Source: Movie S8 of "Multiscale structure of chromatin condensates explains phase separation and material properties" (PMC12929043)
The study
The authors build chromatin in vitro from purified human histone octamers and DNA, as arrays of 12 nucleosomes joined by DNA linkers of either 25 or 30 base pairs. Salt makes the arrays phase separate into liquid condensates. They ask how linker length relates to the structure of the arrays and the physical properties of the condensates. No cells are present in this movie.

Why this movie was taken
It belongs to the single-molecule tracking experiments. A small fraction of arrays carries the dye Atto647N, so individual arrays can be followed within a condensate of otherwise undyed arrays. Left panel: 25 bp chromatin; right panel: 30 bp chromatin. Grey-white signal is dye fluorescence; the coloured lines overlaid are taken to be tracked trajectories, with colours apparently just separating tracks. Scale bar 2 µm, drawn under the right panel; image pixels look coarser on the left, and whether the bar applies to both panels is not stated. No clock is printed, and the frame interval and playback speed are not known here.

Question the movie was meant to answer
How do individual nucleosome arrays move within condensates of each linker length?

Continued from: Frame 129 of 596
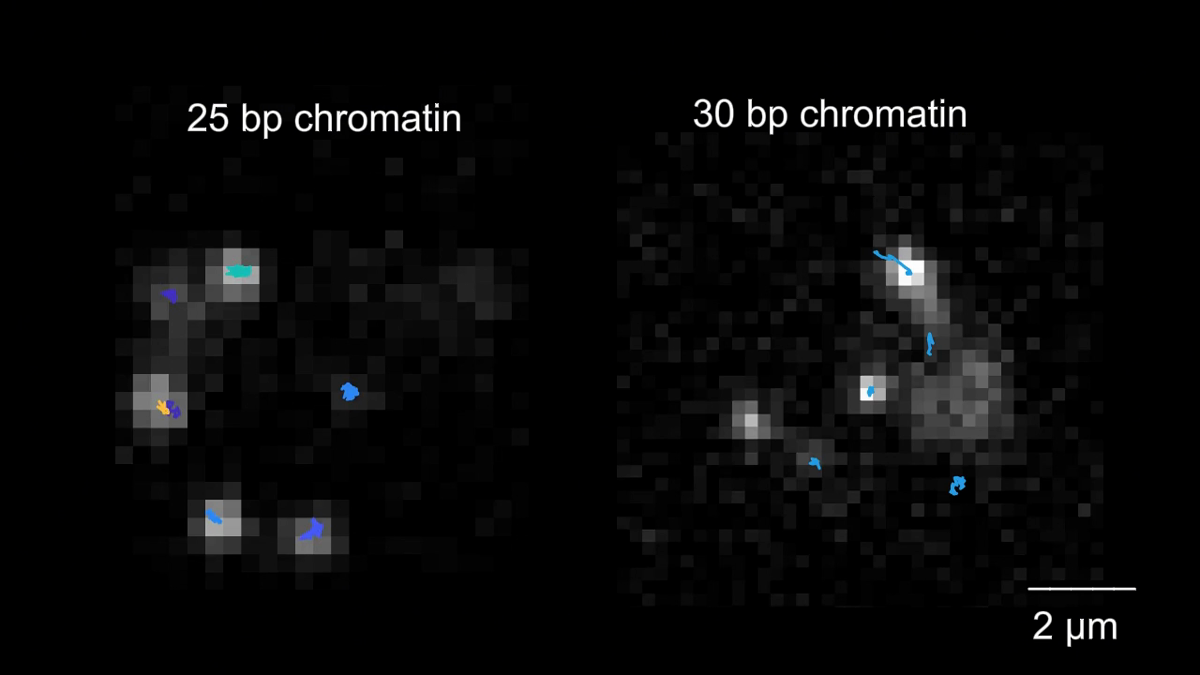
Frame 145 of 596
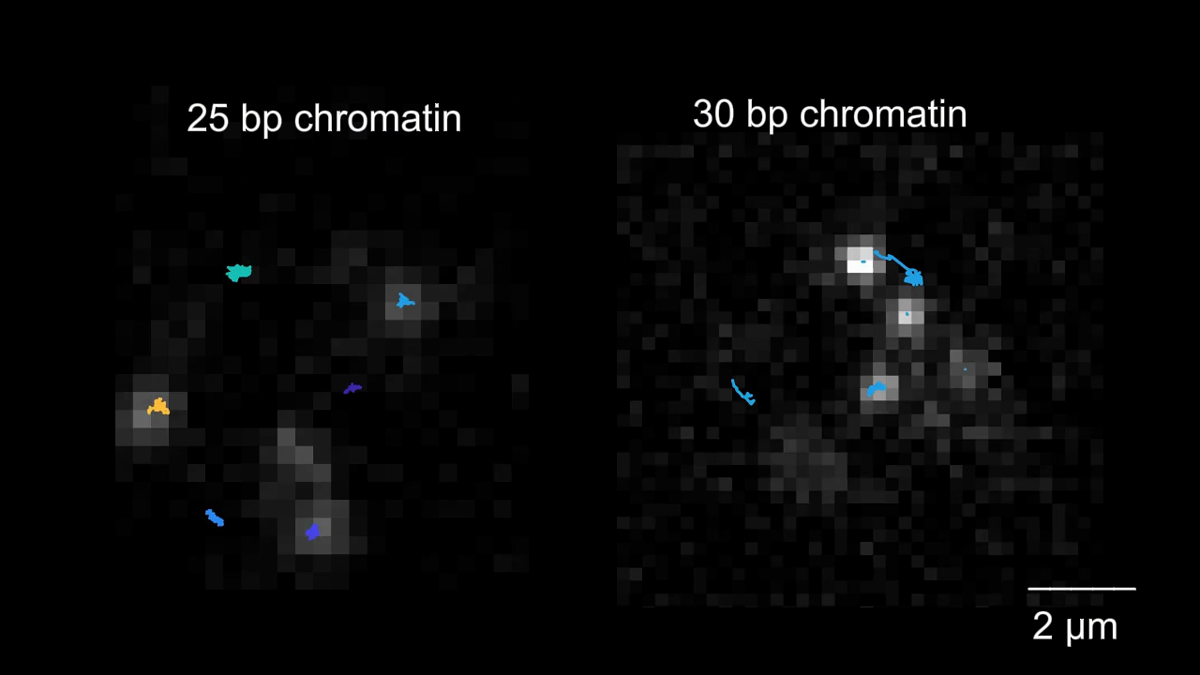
Arrays in 30 bp chromatin alternate between pausing and moving on. After its journey, the bright upper array lingers, adding a cluster about 0.3 µm across, while its signal intermittently stretches downward. Then two bright peaks stand about 1.3 µm apart, on either side of that cluster, each starting a new track. Probably overlapping arrays broke contacts and diffused apart, so that cluster may have mixed molecules, although replacement by arrays entering focus is possible. A left array is tracked for about 0.5 µm before disappearing, whereas the middle one stays within about 0.3 µm: contact networks seem uneven even here.

In 25 bp chromatin, the central array returns at its old site, is retracked there and goes dark again, strengthening the case for site memory. Both upper-left arrays and the lower-left array also go dark without visibly leaving. Yet an untracked, shifting signal appears between the central and lower arrays, and haze about 0.5 µm from where the upper central array was lost condenses into a tracked right-hand spot, either that array returning or another entering focus. Some 25 bp arrays may therefore be mobile too.

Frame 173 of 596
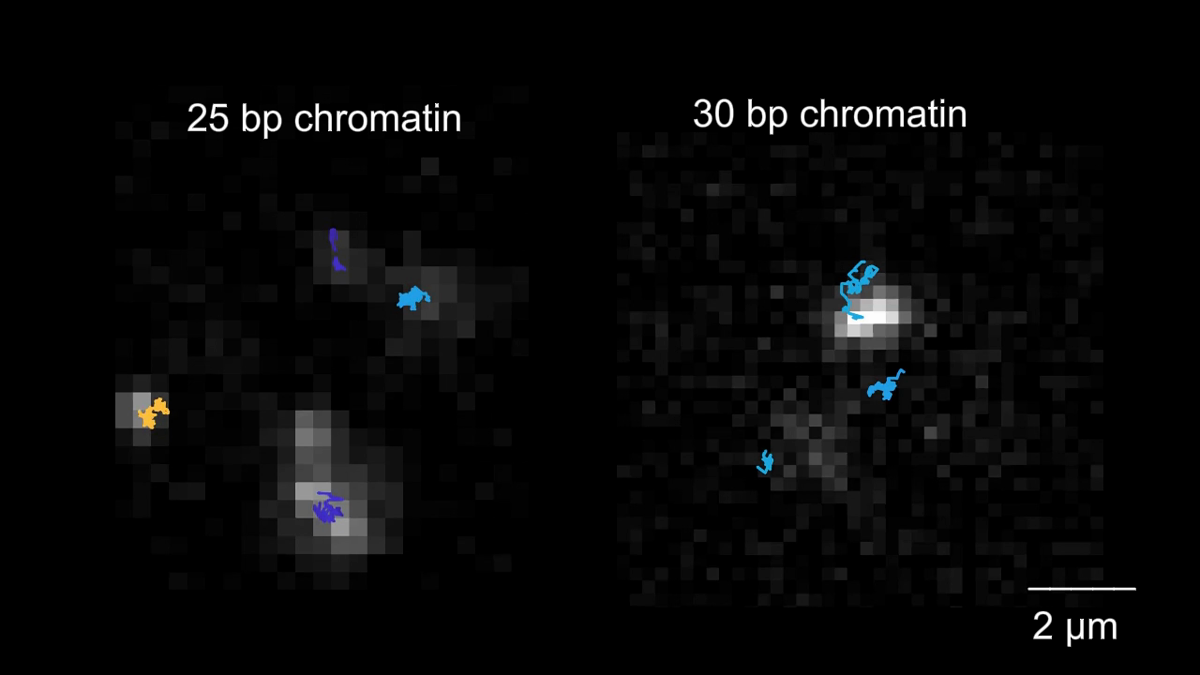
Arrays in 30 bp chromatin now explore the liquid while remaining tracked. The upper array loops and doubles back through a region about 1.1 µm long, its spot mostly following the growing path, so this case depends less on guessing identities across gaps. The irregular reversals fit thermal diffusion, probably with neighbour contacts breaking and re-forming. Its companion wanders about 0.6 µm before its track is replaced, then their signals overlap into one elongated patch, making the latest steps less certain. Others move too: a lower-left array appears, stays within about 0.4 µm while tracked, then shifts about 0.7 µm within two images and fades, while the middle one leaves its cluster only shortly before going dark.

In 25 bp chromatin, the right-hand and left arrays thicken tracks about 0.6 µm across without leaving. An array at a new upper site, not the earlier upper central one, appears and is tracked across two knots roughly 0.6 µm apart, suggesting a hop between holding sites, although bright signal still at the upper knot when the lower one starts could mean two arrays. Local restraint still looks stronger at 25 bp, but the unknown real time per image prevents a firm ranking.

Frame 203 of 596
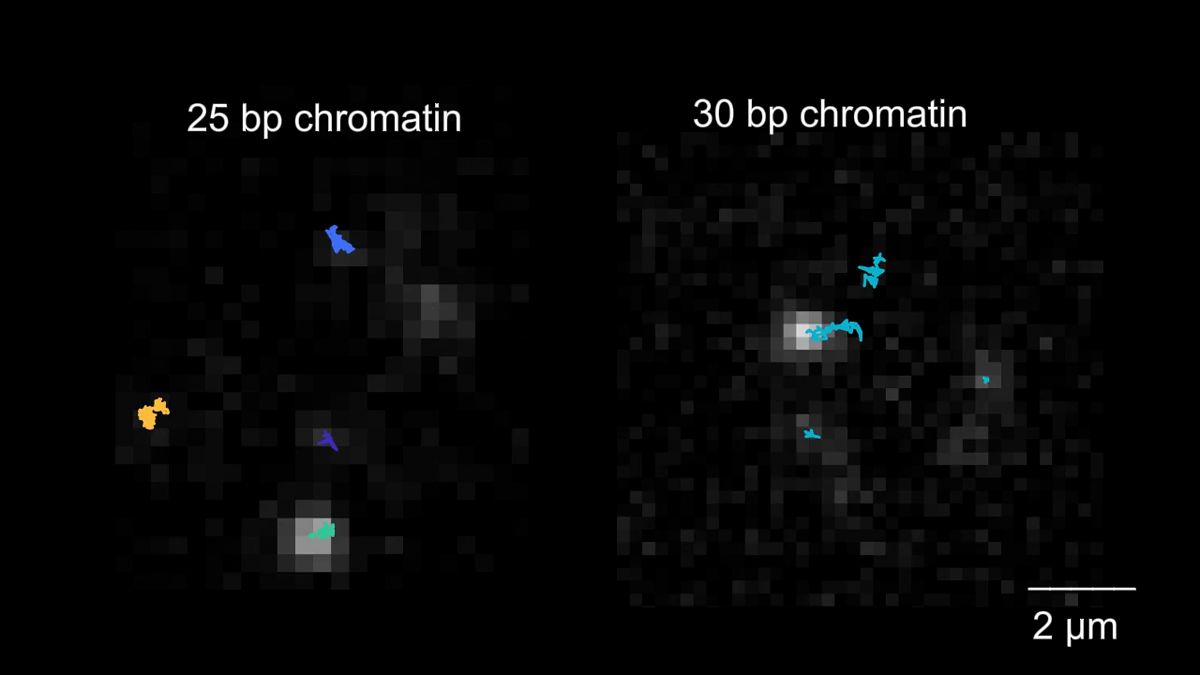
Two overlapping 30 bp arrays come apart and travel, the clearest exchange of neighbours so far. Their merged patch first tightens, then splits into peaks about 1 µm apart that widen to roughly 1.7 µm. The lower array does most of the moving, its track running about 1 µm leftward, while the upper jitters within 0.6 µm before going dark. Probably each broke and remade contacts independently, so thermal diffusion carried them apart; nothing requires a directed pull. Which of the two made the earlier long looping path cannot be told once their spots overlap, so its full length may overstate a single array's travel. Elsewhere, haze on the right gathers into a newly tracked spot, probably an array entering focus.

In 25 bp chromatin, the lower array holds one site, adding only a 0.5 µm cluster, and the left array dims and brightens in place before going dark. The upper signal brightens back at its upper knot, so the proposed hop was either reversed or two arrays. This favours slower contact exchange at 25 bp, if one image stands for a similar time in both.

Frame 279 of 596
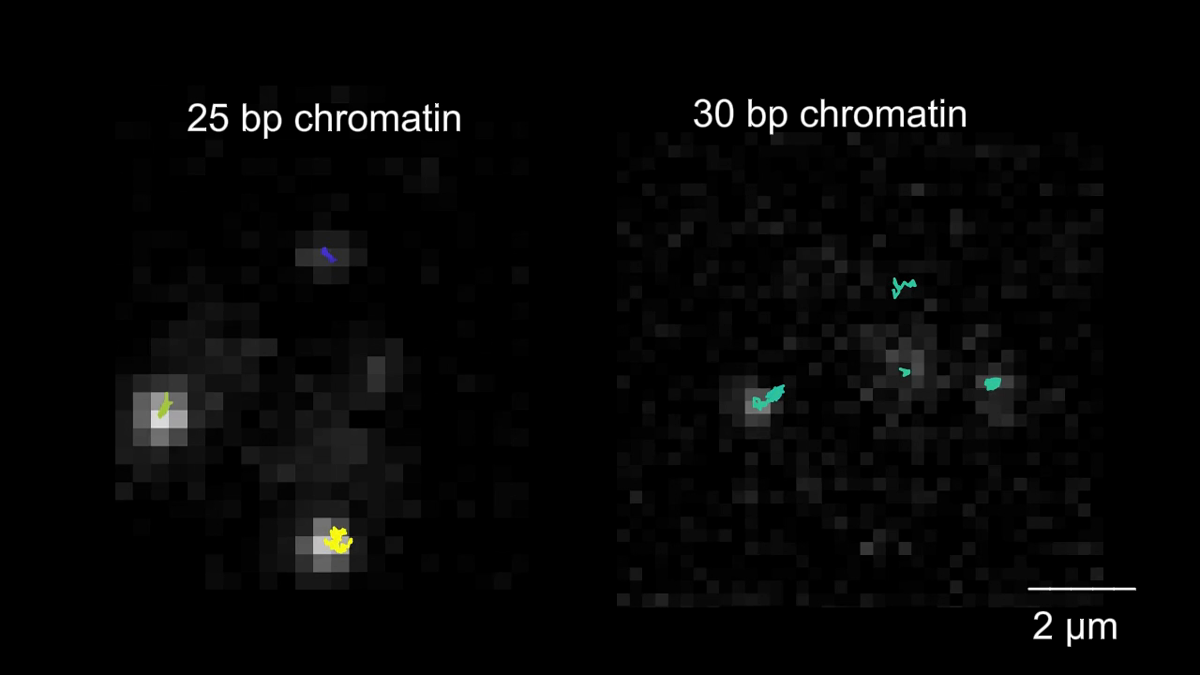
A 30 bp array travels through the liquid and is lost, while a neighbour lingers nearby. The bright upper signal reverses from its leftward run and descends, its track following a net move of about 1.2 µm until it spreads into haze, by fast motion, loss of focus or fading. The spot that follows is not clearly the same molecule: a dimmer array was already visible and tracked at that lower site while the upper one was still bright. That lower array then stays within about 0.7 µm. Capture of a travelling array is therefore not shown; the pair shows that arrays in one condensate can differ in motion at the same moment. A third array appears between them and to the right, is tracked only briefly and vanishes. The right-hand array stays within 0.3 µm, while broad haze above brightens and thins.

In 25 bp chromatin, the central array spreads its track downward, dims, and signal reappears about 0.8 µm away on the bar near the track's end before going dark: probably a real relocation, against my picture of fixed sites. The lower array shifts about 0.5 µm, goes dark and returns in place; the upper one barely moves. Beside the left array a second bright spot appears within one image, about 0.9 µm away on the bar, and the two later blur into one tracked spot, so that track may mix arrays.

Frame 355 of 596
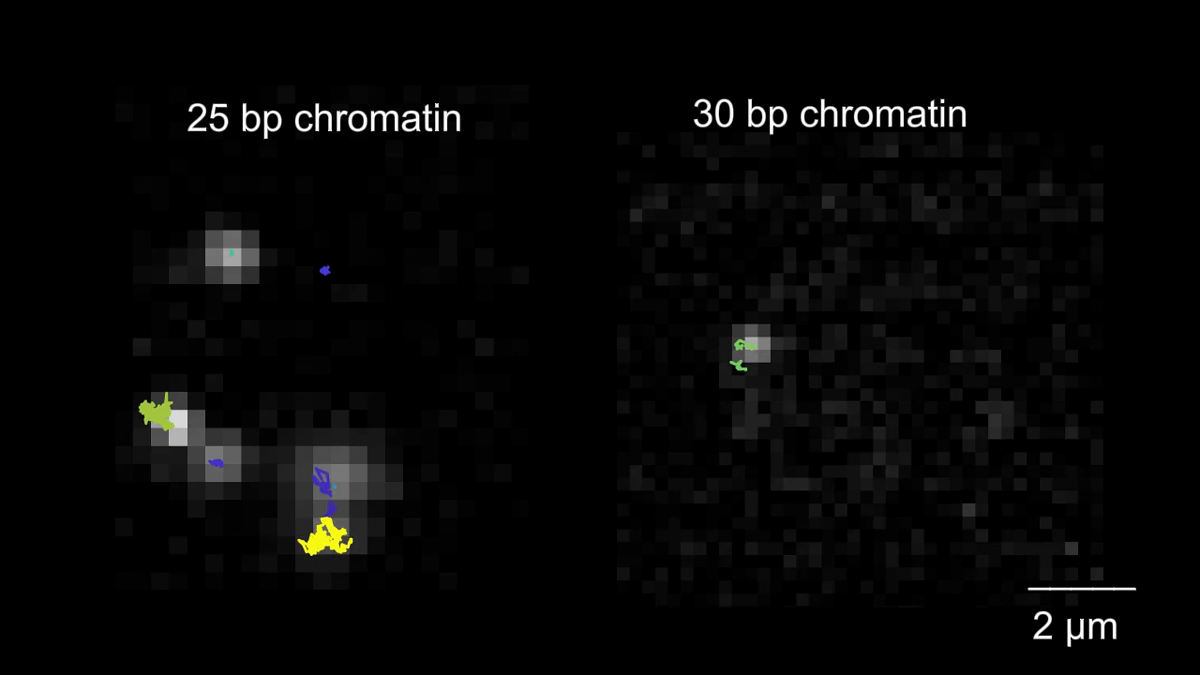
Arrays in 25 bp chromatin are held but slowly creep, as the longest surviving tracks now show. The lower array's single track widens from about 0.5 to 1 µm on the bar, mostly early, then extends upward. The left array's track keeps growing into a patch about 0.6 µm across, even after its signal drops sharply, and its bright spot finally sits at the lower-right edge. Probably contacts break a few at a time, letting each array shuffle without escaping, though two arrays had already blurred together here. A new array appears and is tracked to the lower right of the left one, probably entering focus. The upper array goes dark and returns within about 0.2 µm, then signal appears about 1.7 µm away, more likely a different array.

In 30 bp chromatin, the lingering left array stays on its compact track, then all spots vanish. Two appear later; the left one, about 1 µm from the lost site, is tracked for about 0.5 µm, while the other disperses into haze or is lost. Bleaching, focus loss or rapid motion could all contribute, so this darkness is not evidence of faster 30 bp diffusion.

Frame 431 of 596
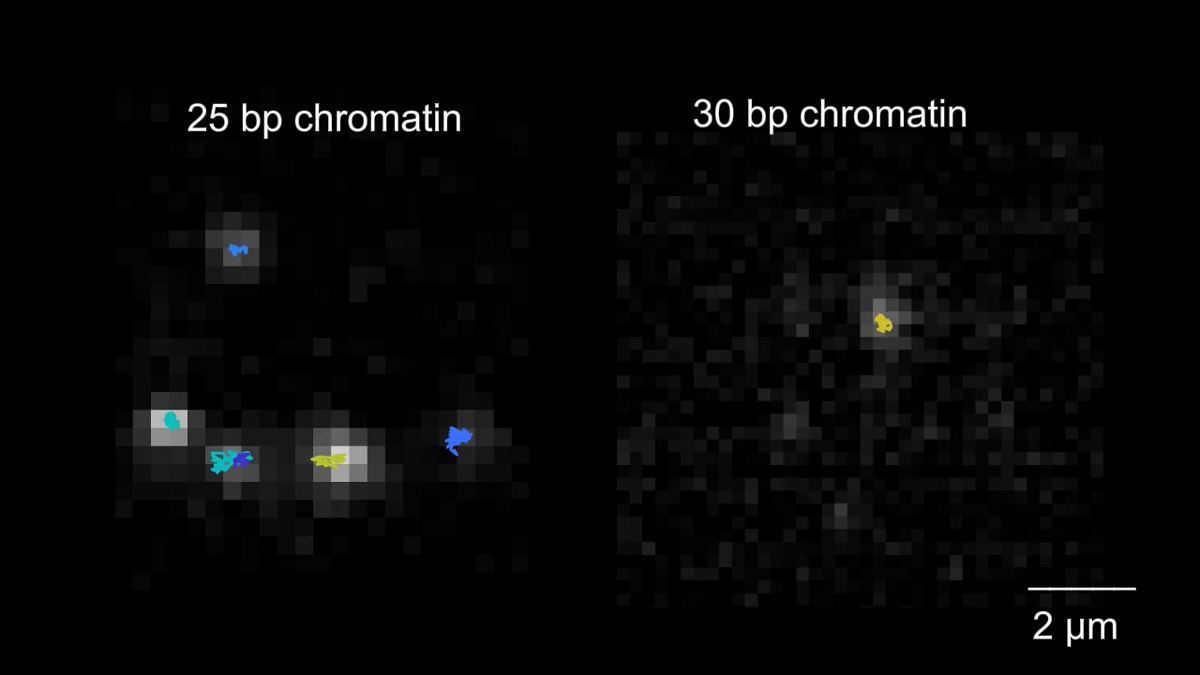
Arrays in 25 bp chromatin keep rattling around their sites, with creep of a few tenths of a micrometre. The left array dims and brightens twice in place, and the upper one goes dark after stepping about 0.3 µm, then returns nearby. The newer array beside the left one shifts about 0.4 µm to the right as its track spreads to 0.7 µm, probably breaking a few contacts at a time. In the lower centre, overlapping signals broaden, stretch sideways and end as one compact spot while the lowest site darkens. Several arrays probably mixed there, so the upward creep I described is less certain. Haze on the right becomes a tracked spot, probably an array entering focus.

A 30 bp array moves about 0.8 µm on one track, pauses, then fades. Meanwhile haze gathers about 2 µm away into a spot held within 0.3 µm. Both are visible together, so this is a second array slowing or entering focus, not a long jump. Mobility differences remain modest and provisional.

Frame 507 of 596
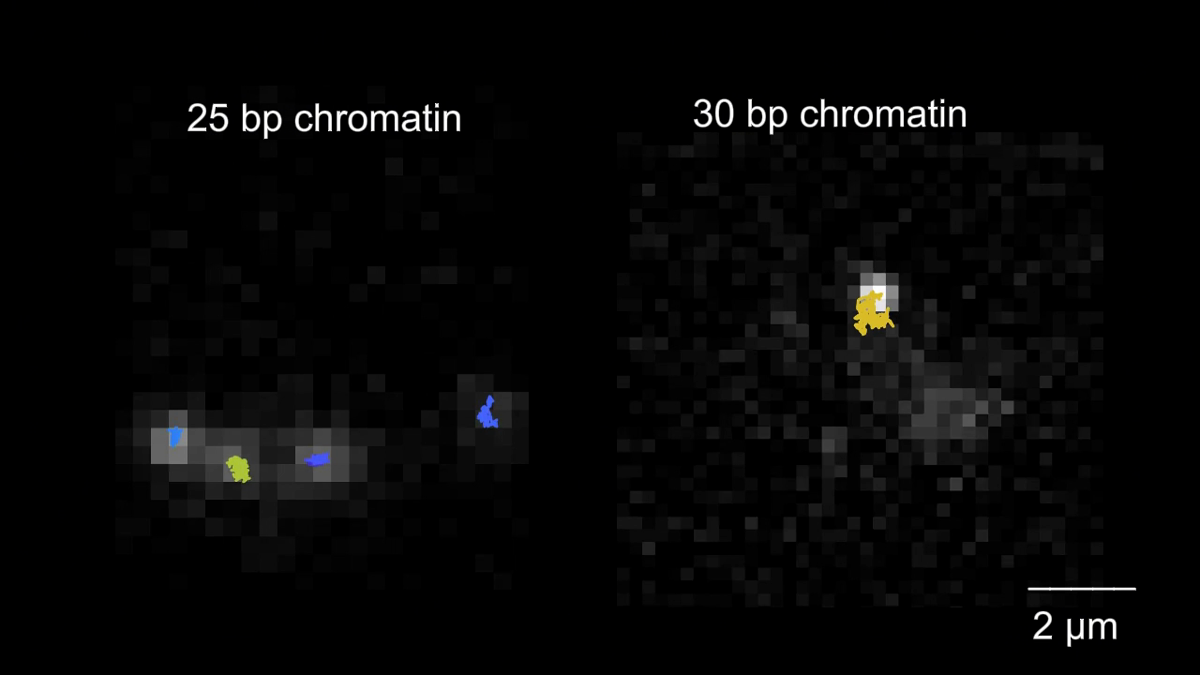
Arrays in 30 bp chromatin keep loosening and moving on. The array I described as held within 0.3 µm wanders on one unbroken track until it covers about 0.8 µm, its bright spot ending at the upper edge, so that compactness reflected a short sample rather than lasting capture. Late on, a second bright array appears within one image about 1 µm away, wanders close and out again over about nine images and is lost; the first stays near its cluster throughout, so two arrays can be neighbours only briefly. Below, an array appears; its track ends and another starts at a spot about 1 µm from the first, perhaps the same array moving fast enough to break linking. That second track climbs about 0.8 µm, then its signal spreads into haze, probably by faster motion or leaving focus.

In 25 bp chromatin, the lower-left array stays within about 0.4 µm, and the left one goes dark, then returns roughly 0.3 µm lower. The lower central signal flares and fades, its peak shifting about 0.5 µm as dyes in a mixture bleach or blink. The right-hand array is retracked about 0.6 µm from its old site, so creep or replacement is possible. The upper array stays lost. Slower 25 bp exchange remains favoured.

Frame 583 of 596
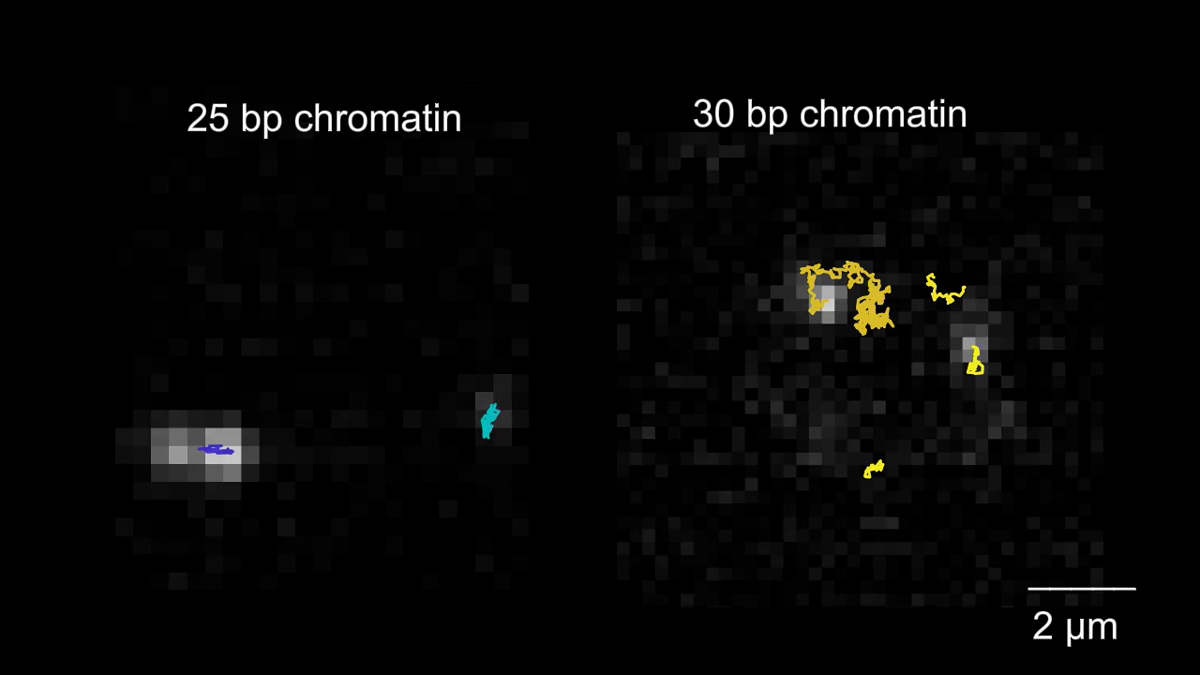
A 30 bp array leaves its local neighbourhood on one unbroken track, the longest clean journey here. The upper array first wanders within its old 0.8 µm cluster, then climbs, runs leftward and turns down, widening its track to about 1.7 µm while its spot stays near the growing end. Its spread per image while clustered was about half that of the journey, at the low edge of what one uniform random walk would give by chance, so release from a tighter set of contacts is plausible but not required; the turns argue against a directed pull. Lower haze gathers into a spot tracked over nearly 1 µm before dispersing, and two right-hand spots appear successively about 1.1 µm apart, so they may be one array or two.

In 25 bp chromatin, an upper spot appears, stays within about 0.2 µm and goes dark. It lies more than 2 µm on the bar from where the upper array was lost, so it is more likely a different one. The right-hand array disappears and returns nearby. The lower-left track leaps toward its neighbour, and its replacement lies between two peaks, so tracking probably mixes arrays. The lower central signal fades without visible escape. Slower 25 bp exchange remains favoured.

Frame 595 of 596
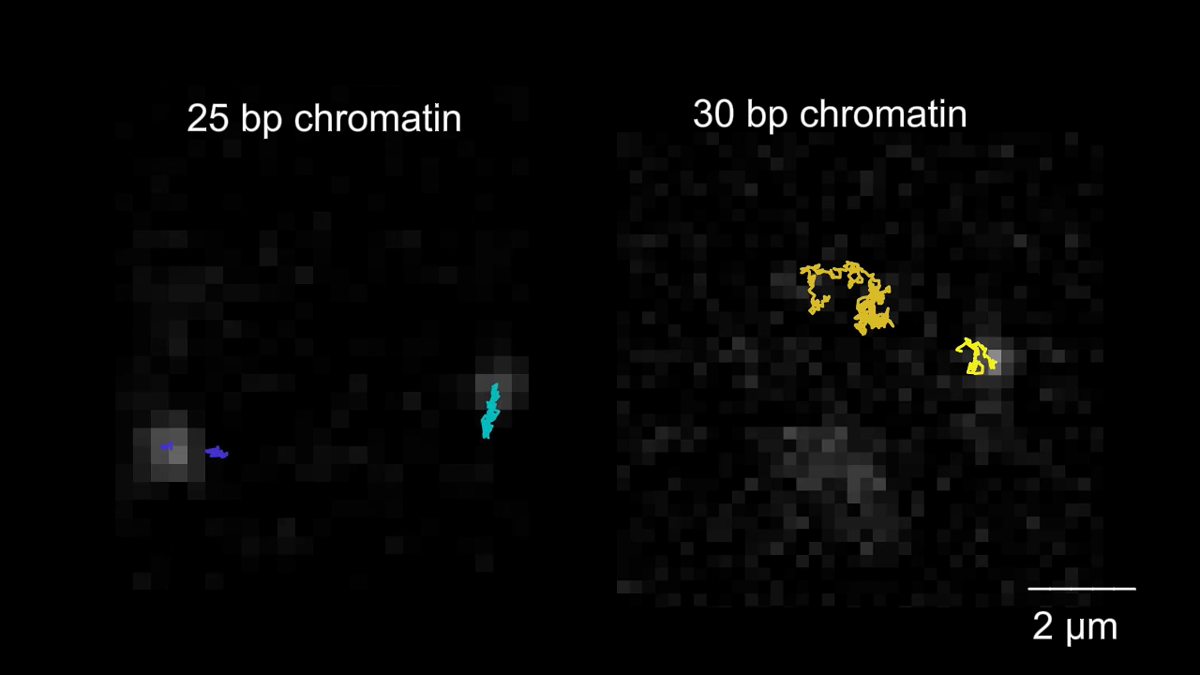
Arrays in both condensates end the movie still shuffling among contacts. In 30 bp chromatin, the right-hand array climbs, swings left, then turns back rightward, widening its track to about 0.7 µm with its spot at the growing end; such reversals fit thermal diffusion through breaking and re-forming contacts. The upper array goes dark at the end of its long path, so whether new partners recapture it is unknown. Lower haze spreads into a patch nearly 2 µm across, probably out-of-focus arrays, with fast motion possible.

In 25 bp chromatin, the two lower-left peaks stay about 0.8 µm apart as the right one goes dark and the left gains its own track. This supports two held arrays mixed by tracking, not one array jumping. The right-hand array creeps upward about 0.4 µm on the bar, so restraint there yields too. Across all spots followed, mean squared displacement grows roughly five to ten times faster per image at 30 bp than at 25 bp, so exchange is slower at 25 bp unless one image stands for a much shorter time there.

